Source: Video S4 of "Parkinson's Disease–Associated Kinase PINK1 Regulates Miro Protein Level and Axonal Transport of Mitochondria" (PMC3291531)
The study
The authors change the levels of the Parkinson's disease kinase PINK1, of Miro (a mitochondrial outer-membrane GTPase that helps link mitochondria to kinesin motors) and of fission/fusion proteins in Drosophila, and film mitochondria in motor axons of living, anaesthetised third-instar larvae.

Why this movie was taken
It is the Miro knockdown (Miro-RNAi) example, one of a set that includes wild type. Mitochondria-targeted GFP (green), driven in motor neurons by OK6-Gal4, marks mitochondria in a segmental nerve near the ventral ganglion, which lies to the right. Before recording, a central stretch of about 61.5 µm was photobleached for 30 s so that mitochondria entering it from the unbleached ends could be followed. Single panel, confocal, one frame every 2 s for 300 s; recorded field about 98 µm long. Leftward movement is anterograde (away from the cell bodies), rightward is retrograde. Scale bar 10 µm.

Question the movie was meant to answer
How do mitochondria behave in these axons when Miro is knocked down: do they move, in which direction, how many and how fast, and how long are they?

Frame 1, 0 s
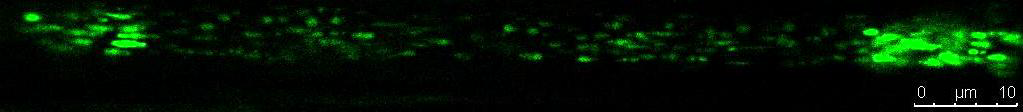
Motor axons run bundled in this segmental nerve, carrying mitochondria between their cell bodies in the ventral ganglion and the distant muscle synapses. From other work, axonal microtubules point plus-end outward, so kinesin-1 hauls mitochondria anterograde and dynein brings them back. Miro, anchored in the outer membrane, couples them to kinesin through Milton and also supports dynein-driven runs; many axonal mitochondria normally stay parked. Knocking Miro down tests how much of this traffic depends on that link, and PINK1 is of interest because it may act on the same machinery.

At the start, mito-GFP is strong in mitochondria at both flanks and weak across the middle, where bleaching removed fluorescence but not the organelles: many dim, mostly short or round mitochondria still sit there. A bright mitochondrion appearing in this stretch would therefore have come from a flank, the ganglion side supplying anterograde arrivals and the distal side retrograde ones. Mitochondria on the ganglion side are crowded, and in the close-up they form ovals and elongated bodies that merge, probably because neighbouring axons overlap and the signal saturates, so their lengths are uncertain. The bleach edge there is still sharp, with no bright mitochondrion clearly beyond it. One frame cannot show which mitochondria are moving.

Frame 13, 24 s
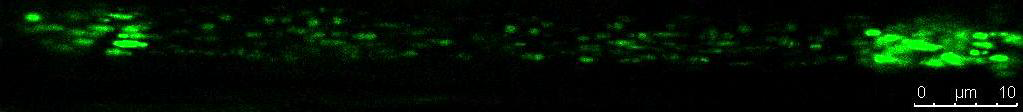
Kinesin is already moving a few mitochondria in these Miro-depleted axons, while most stay parked over these 24 s. The oval and elongated bodies of the distal flank keep their positions and spacing, as do the crowded ones on the ganglion side and most dim residents between. In other work on fly motor axons, mitochondria run at several tenths of a micrometre per second, so the movement here is slow.

A small mitochondrion just inside the bleached stretch on the ganglion side advances about 2.6 µm anterograde relative to its neighbours and brightens as it goes. It pauses, steps on between about 14 and 20 s, then holds its place to 24 s. It already lay inside the edge at the start, so its origin in the flank is likely but unseen.

Mid-nerve, a dim, probably bleached mitochondrion travels about 3.5 µm anterograde (0.15 µm/s) past parked residents, and another, between it and the ganglion-side edge, creeps about 1.5 µm the same way. Bleaching therefore hides movers as well as residents. No retrograde entry is visible.

Weak motor coupling without Miro fits so few, slow movers, but parked mitochondria are also common in normal axons, so the comparison with wild type matters.

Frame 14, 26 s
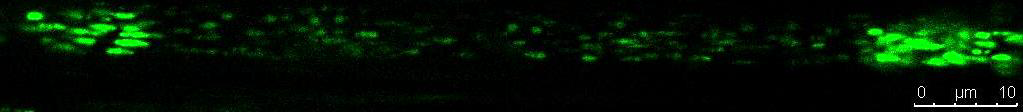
The mitochondria of the distal flank stay parked over these 2 s, although they look much stronger. Each oval or elongated body brightens where it already lay, with its neighbours in the same order and spacing, and several axons brighten together. Motor-driven transport would displace individual mitochondria along their tracks, and new mito-GFP could not accumulate this fast, so this part of the nerve has probably shifted into focus. The whole nerve also jumps about 0.2 µm toward the ganglion, which suggests a slight movement of the larva.

The sharper view helps with length: one well-separated distal mitochondrion is an oval about 2 µm long, while the longer streak beside it could be one organelle or two end to end.

The small mover near the ganglion-side bleach edge holds its place. Its advance came before this focus change, so focus does not explain it. The dim mid-nerve movers gain nothing measurable in so short a time, and no new entry is visible in either direction.

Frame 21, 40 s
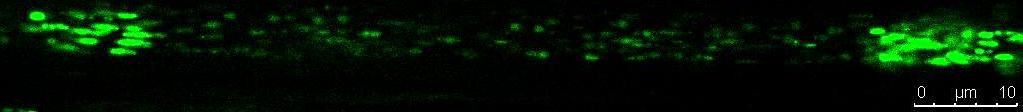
The small mitochondrion near the ganglion-side bleach edge proves a genuine, though halting, anterograde mover. Between about 28 and 32 s it gains roughly 1 µm on the oval mitochondrion at the edge and closes on a small parked spot ahead of it, then nearly stops and slips back about half a micrometre near 38 s. Its neighbours keep their places, so tissue motion does not explain these steps; its origin in the flank remains unproven. Kinesin, through residual Miro or another adaptor, probably engages it only briefly, and dynein may cause the backward step.

Mid-nerve, the dim mitochondrion keeps moving anterograde, gaining a further 2 µm (about 0.15 µm/s), and the slower dim one nearer the ganglion gains about 1 µm. Both pass or leave parked residents that do not follow.

The other mitochondria stay parked: the distal ovals and the crowded ganglion-side bodies keep their order and spacing, with no visible fission or fusion. No retrograde entry appears. So far, movement in these Miro-depleted axons is sparse, slow and anterograde.

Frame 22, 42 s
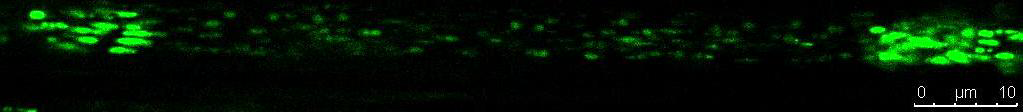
Nearly all mitochondria of these Miro-depleted axons stay parked over these 2 s. On the ganglion side, the large merged body and the ovals beside it all shift together by a fraction of a micrometre, mainly across the nerve, while keeping their order and spacing. Kinesin or dynein would pull individual organelles along the axon, so this common sideways shift is more likely a slight movement of the larva or nerve. The slight changes in their outlines are no evidence of fission or fusion, because the signal is saturated and a small change of focus would alter them too.

The halting anterograde mover inside the bleach edge gains at most about 0.3 µm, and the dim mid-nerve mover about as much, both near the limit of what two frames can show. No mitochondrion enters from either flank. At several tenths of a micrometre per second, a run would cover only about 1 µm between frames, so this interval adds little by itself.

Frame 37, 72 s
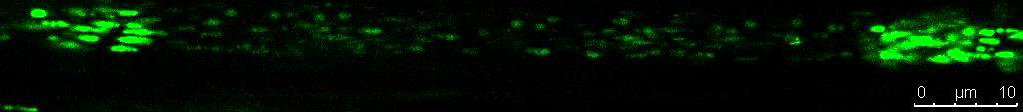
Kinesin gives the dim mid-nerve mitochondrion the fastest run so far, while the bright mover near the ganglion-side edge only creeps. The dim one gains nearly 8 µm anterograde over these 30 s, reaching about 0.4 µm/s between 56 and 68 s, within the range reported for fly motor axons. Some mitochondria can therefore still engage motors well after Miro knockdown. The other dim mover, nearer the ganglion, gains about 2 µm and stops near 62 s.

The bright mover's stop at 40 to 42 s was only a pause. It gains about 1.5 µm while the oval at the edge stays put, reaches the parked spot ahead by about 62 s, draws level beside it and halts to 72 s. Two separate bodies remain visible, so the spot was there before the mover arrived; overlap cannot show whether they touch or share an axon.

A fainter speck in the flank, just behind the oval, also creeps about 1 µm anterograde in short steps and has not crossed the bleach edge.

The other clearly visible mitochondria stay parked, and no retrograde entry is seen.

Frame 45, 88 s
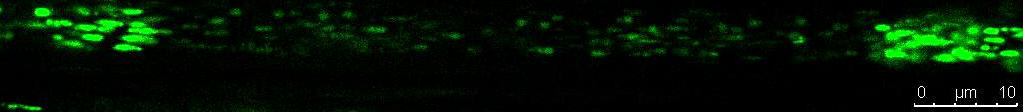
The whole nerve slides slightly toward the ganglion over these 16 s, while nearly all its mitochondria stay parked within it. The distal ovals, the dim bleached organelles and the crowded ganglion-side bodies all shift the same way by about 0.3 to 0.5 µm, keeping their order and spacing. Dynein would carry individual mitochondria past their neighbours, so this common shift is not retrograde transport. A slow movement or relaxation of the larva is the likelier cause.

Against that drift, the bright anterograde mover makes no further advance. It stays beside the spot it reached near 62 s, and the two move back together with the tissue. The dim mid-nerve mover gains a last 1.5 µm or so and stops by about 84 s, so its run was followed by a halt too. The faint speck behind the edge oval gains only a few tenths of a micrometre.

A very faint mitochondrion between mid-nerve and the ganglion-side edge seems to move about 2.5 µm toward the ganglion, against the outward movers and beyond the drift. It is barely above background, so dynein transport is only suggested.

No bright mitochondrion enters from either flank, and none visibly divides or fuses.

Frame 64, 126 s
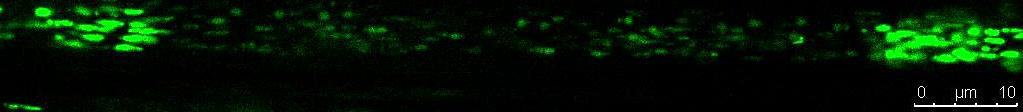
Dynein now brings a mitochondrion out of the distal flank, and kinesin brings one out of the ganglion side, so both bleach edges are being crossed. At the distal edge a small mitochondrion emerges beyond the flank bodies between about 100 and 106 s and holds there, about 1 µm inside the bleached stretch, to 124 s. It stands out against its bleached neighbours because it keeps its mito-GFP. Growth or fission of a flank mitochondrion could look similar at first.

At the ganglion edge the oval looks stretched on its distal side from about 114 to 122 s, and by 126 s a separate speck lies roughly 2 µm ahead of it. This is probably the faint speck that earlier crept up behind the oval, overlapping it as it passed. Fission of the oval cannot be excluded, but the oval keeps its shape afterwards.

The first bright mover stays beside the spot it reached near 62 s, so its pause now exceeds a minute. The dim mid-nerve movers gain little. The other clear mitochondria keep their order and spacing, and their slight common shifts fit tissue movement and focus.

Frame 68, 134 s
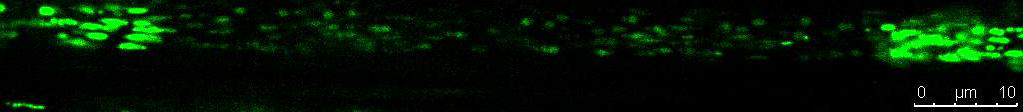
Kinesin restarts the first bright mover, which leaves the parked spot beside it and runs anterograde after a pause of more than a minute. At 126 to 130 s the two form a continuous hook. By 132 s a short streak has pulled clear of a compact spot, and by 134 s they lie about 2 µm apart, the streak having advanced roughly 0.3 µm/s. The spot sits where a small resident lay before the mover arrived, and the streak leaves along the line on which the mover came. Two overlapping organelles separating is therefore the simplest reading; fission of one hooked mitochondrion would need them to have fused first, for which nothing is seen.

Dynein is active too. The small mitochondrion that emerged from the distal flank now moves about 1 µm toward the ganglion relative to its neighbours and separates from the flank bodies. The whole nerve drifts about 0.4 µm the same way, too little to explain it.

A dim, blurred mitochondrion ahead of the streak also runs anterograde by about 1.5 µm. The speck just beyond the edge oval holds its place, and the other mitochondria stay parked.

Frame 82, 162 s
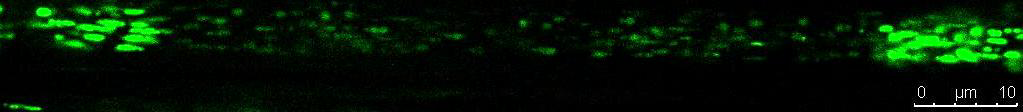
The bright mitochondrion keeps moving anterograde, but kinesin drives it in bursts rather than in one sustained run. Its fast start fades almost at once: from 134 to 148 s it gains only about 0.7 µm on the spot left behind. It then covers nearly 1 µm in 4 s and averages roughly 0.1 µm/s to 162 s, ending about 4.5 µm ahead of the spot. The 0.3 µm/s seen at 134 s was therefore only brief. Its length stays near 1 µm. Weak or intermittent motor coupling without Miro would explain the stalls, though obstacles in the axon could too.

The retrograde mitochondrion from the distal flank behaves the same way. Dynein carries it about 2 µm toward the ganglion by 140 to 142 s, at roughly 0.3 µm/s, and it then parks beside a bleached resident.

A dim, blurred mitochondrion ahead of the bright one travels about 5 µm anterograde, mostly before 150 s. The speck ahead of the edge oval gains perhaps 0.3 µm until 156 s. The flank mitochondria shift together by about 0.2 to 0.3 µm anterograde, so the nerve is drifting back, and I see no clear fission or fusion.

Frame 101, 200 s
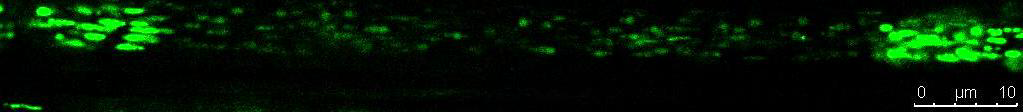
Kinesin now carries the breakaway mitochondrion through its longest run so far, which weakens my picture of purely brief bursts. It slips back nearly 1 µm at 164 to 166 s, then advances anterograde at about 0.2 µm/s, reaches roughly 0.4 µm/s between 188 and 198 s, and slows again. In all it gains about 8 µm on the spot left behind and passes several parked mitochondria that hold their places. Some motor coupling therefore survives Miro depletion, through residual Miro or another adaptor; it may be that few mitochondria engage motors rather than that every motor is slow. The mover is about 1 µm long. By 194 to 200 s it looks closer to 2 µm, but it is passing a parked resident in projection, so overlap rather than stretching explains most of this.

The speck beyond the ganglion-side edge is now a clear slow mover, gaining almost 3 µm anterograde in a steady creep of about 0.07 µm/s. A dim mitochondrion ahead of the breakaway also gains about 3 µm from 172 s. The retrograde mitochondrion stays parked a few micrometres inside the distal edge, and the flank mitochondria do not move.

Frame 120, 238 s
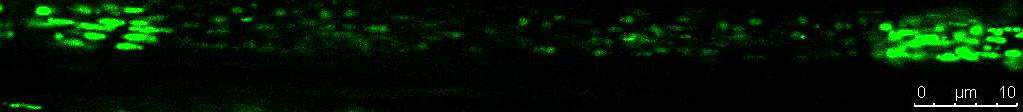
The breakaway mitochondrion continues anterograde, still stopping and starting. It stays nearly still until about 208 s, then advances at about 0.15 µm/s and ends about 4 µm further on. It brightens again along the way and by 232 to 238 s overlaps parked residents, so its length is now unreliable.

Dynein restarts the retrograde mitochondrion that came out of the distal flank. After a pause of about a minute it slips back about half a micrometre near 204 s, then travels about 5 µm toward the ganglion by 234 s, passing behind or beside a parked resident at 222 to 230 s and reaching roughly 0.3 µm/s. It leaves that resident much brighter, probably because it rises into focus, then stalls to 238 s.

A second, dimmer retrograde mitochondrion, on a line nearer the nerve's margin, stands out from 212 s and gains about 3 µm. Its origin is not visible.

The speck beyond the ganglion-side edge creeps another 1.5 µm anterograde, and a dim mitochondrion ahead of the breakaway gains about 4 µm before stalling near 212 to 236 s. The distal flank mitochondria stay parked, with no clear fission or fusion, so traffic remains sparse with Miro depleted.

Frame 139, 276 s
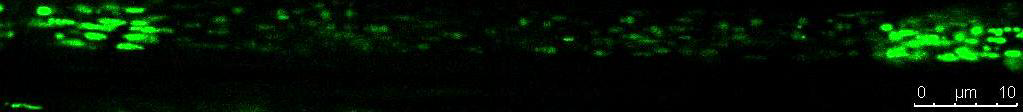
Dynein carries two mitochondria toward the ganglion at once. The brighter one, which came out of the distal flank, barely moves until about 256 s, then covers roughly 3 µm, peaking near 0.25 µm/s between 264 and 272 s, before slowing beside a parked resident. It is about 1 µm long. The dimmer one, on a separate line, gains more than 6 µm at about 0.17 µm/s. Miro depletion therefore leaves some transport in both directions, through residual Miro or other adaptors.

The breakaway mitochondrion continues anterograde, gaining almost 6 µm. It travels at 0.2 to 0.3 µm/s until 250 s, stalls, speeds up again between about 262 and 270 s, then slows once more. Clear of residents, it again measures about 1 µm. The spot it left behind stays put, now about 23 µm back.

The slow speck draws level with that spot by about 270 s and halts. Another small mitochondrion comes out of the ganglion-side flank near the edge oval and gains about 6 µm, so kinesin has brought in a further entrant. The crowded ganglion-side and distal mitochondria remain parked, so movers are still few.

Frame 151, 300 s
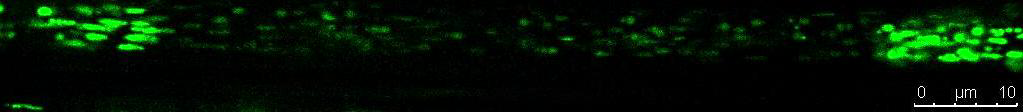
Dynein keeps carrying the retrograde mitochondrion toward the ganglion. It stalls beside residents until about 278 s, steps on, slows again between 284 and 288 s, then reaches 0.3 to 0.4 µm/s after 294 s and ends about 4 to 5 µm further along, overlapping a dim resident.

The breakaway mitochondrion gains about 1 µm by 284 s and pauses, then jumps back about 0.9 µm toward the ganglion between 298 and 300 s. Its neighbours hold still and the place it left is empty, so this is a real reversal rather than a resident coming into focus, although only the last frame shows it. Dynein may have briefly taken over as kinesin disengaged.

On the ganglion side, the small mitochondrion that recently came out of the flank gains about 2.5 µm anterograde, reaching the level of the parked spot. A faint thin streak, near the nerve's margin, also slides anterograde by a micrometre or two.

The flank ovals stay parked, without clear fission or fusion. Over 300 s, these Miro-depleted axons show few, mostly slow and intermittent movers in both directions among many parked mitochondria; how far this departs from normal needs the wild-type movie.

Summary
Kinesin carries axonal mitochondria outward from the ganglion and dynein carries them back; Miro couples mitochondria to this machinery. In these Miro-depleted axons most mitochondria stayed parked for 300 s, holding their order and spacing while the nerve drifted slightly. Bleaching dimmed the central residents, so a few brighter movers could be followed, along with some dim ones.

One small mitochondrion just inside the ganglion-side edge crept anterograde from the start, paused beside a resident spot from about 62 to 130 s, then left it and advanced in bursts to about 23 µm ahead by 276 s. It stepped back briefly several times, last at 298–300 s. A dim mid-nerve mitochondrion ran about 15 µm anterograde in the first 80 s. Two small mitochondria came out from the ganglion-side flank, at about 114–126 s and 250 s. A retrograde mitochondrion emerged from the distal flank at about 104 s and covered 16 µm by 300 s in runs separated by long pauses; a dimmer one ran from 212 to 280 s. No clear fission or fusion occurred.

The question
With Miro knocked down, most mitochondria do not move, but traffic is not abolished. I could follow about six anterograde and two retrograde movers, plus fainter candidates. The brightest anterograde one averaged about 0.1 µm/s over the whole movie and 0.15 µm/s after its long pause, with bursts of 0.4 µm/s; the slowest crept at 0.05 µm/s. The main retrograde one averaged 0.08 µm/s, with bursts of 0.25–0.4 µm/s. The two bright movers measured about 1 µm, and separable distal-flank mitochondria about 2 µm; crowding and saturation prevent a reliable length distribution.

The wild-type movie, analysed the same way, shows several times more traffic: roughly ten moving signals cross a given point in 300 s, against about two here, mostly anterograde in wild type. Several long wild-type tracks also average only about 0.1–0.2 µm/s, including pauses. The knockdown therefore appears to reduce how many mitochondria move more than how fast the movers go. This compares one nerve of each kind, with wild type less deeply bleached, so the ratio is approximate.

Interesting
Movers in both directions stalled and restarted, sometimes beside parked residents, although the bright anterograde one also passed several. Weak motor coupling or local obstacles could explain this. Wild-type movers change speed too, so the stalls are not by themselves a sign of Miro loss. Label microtubules and single axons, and test whether pauses cluster at residents more than chance predicts.

The hooked body at 126–130 s resolved into a moving streak and a stationary spot. Because that spot was there before the mover arrived, release of two overlapping organelles is favoured over fission. Photoactivating matrix GFP in one organelle would show whether contents were shared.

Transport in both directions survived. Residual Miro or Miro-independent adaptors could sustain it; in mouse cells lacking both Miros, TRAK adaptors still drive anterograde motility [PMC5793800], whereas fly Miro mutants lose effective transport both ways [PMC4211407]. Measuring remaining Miro protein and filming single axons in Miro-null larvae would separate these possibilities.

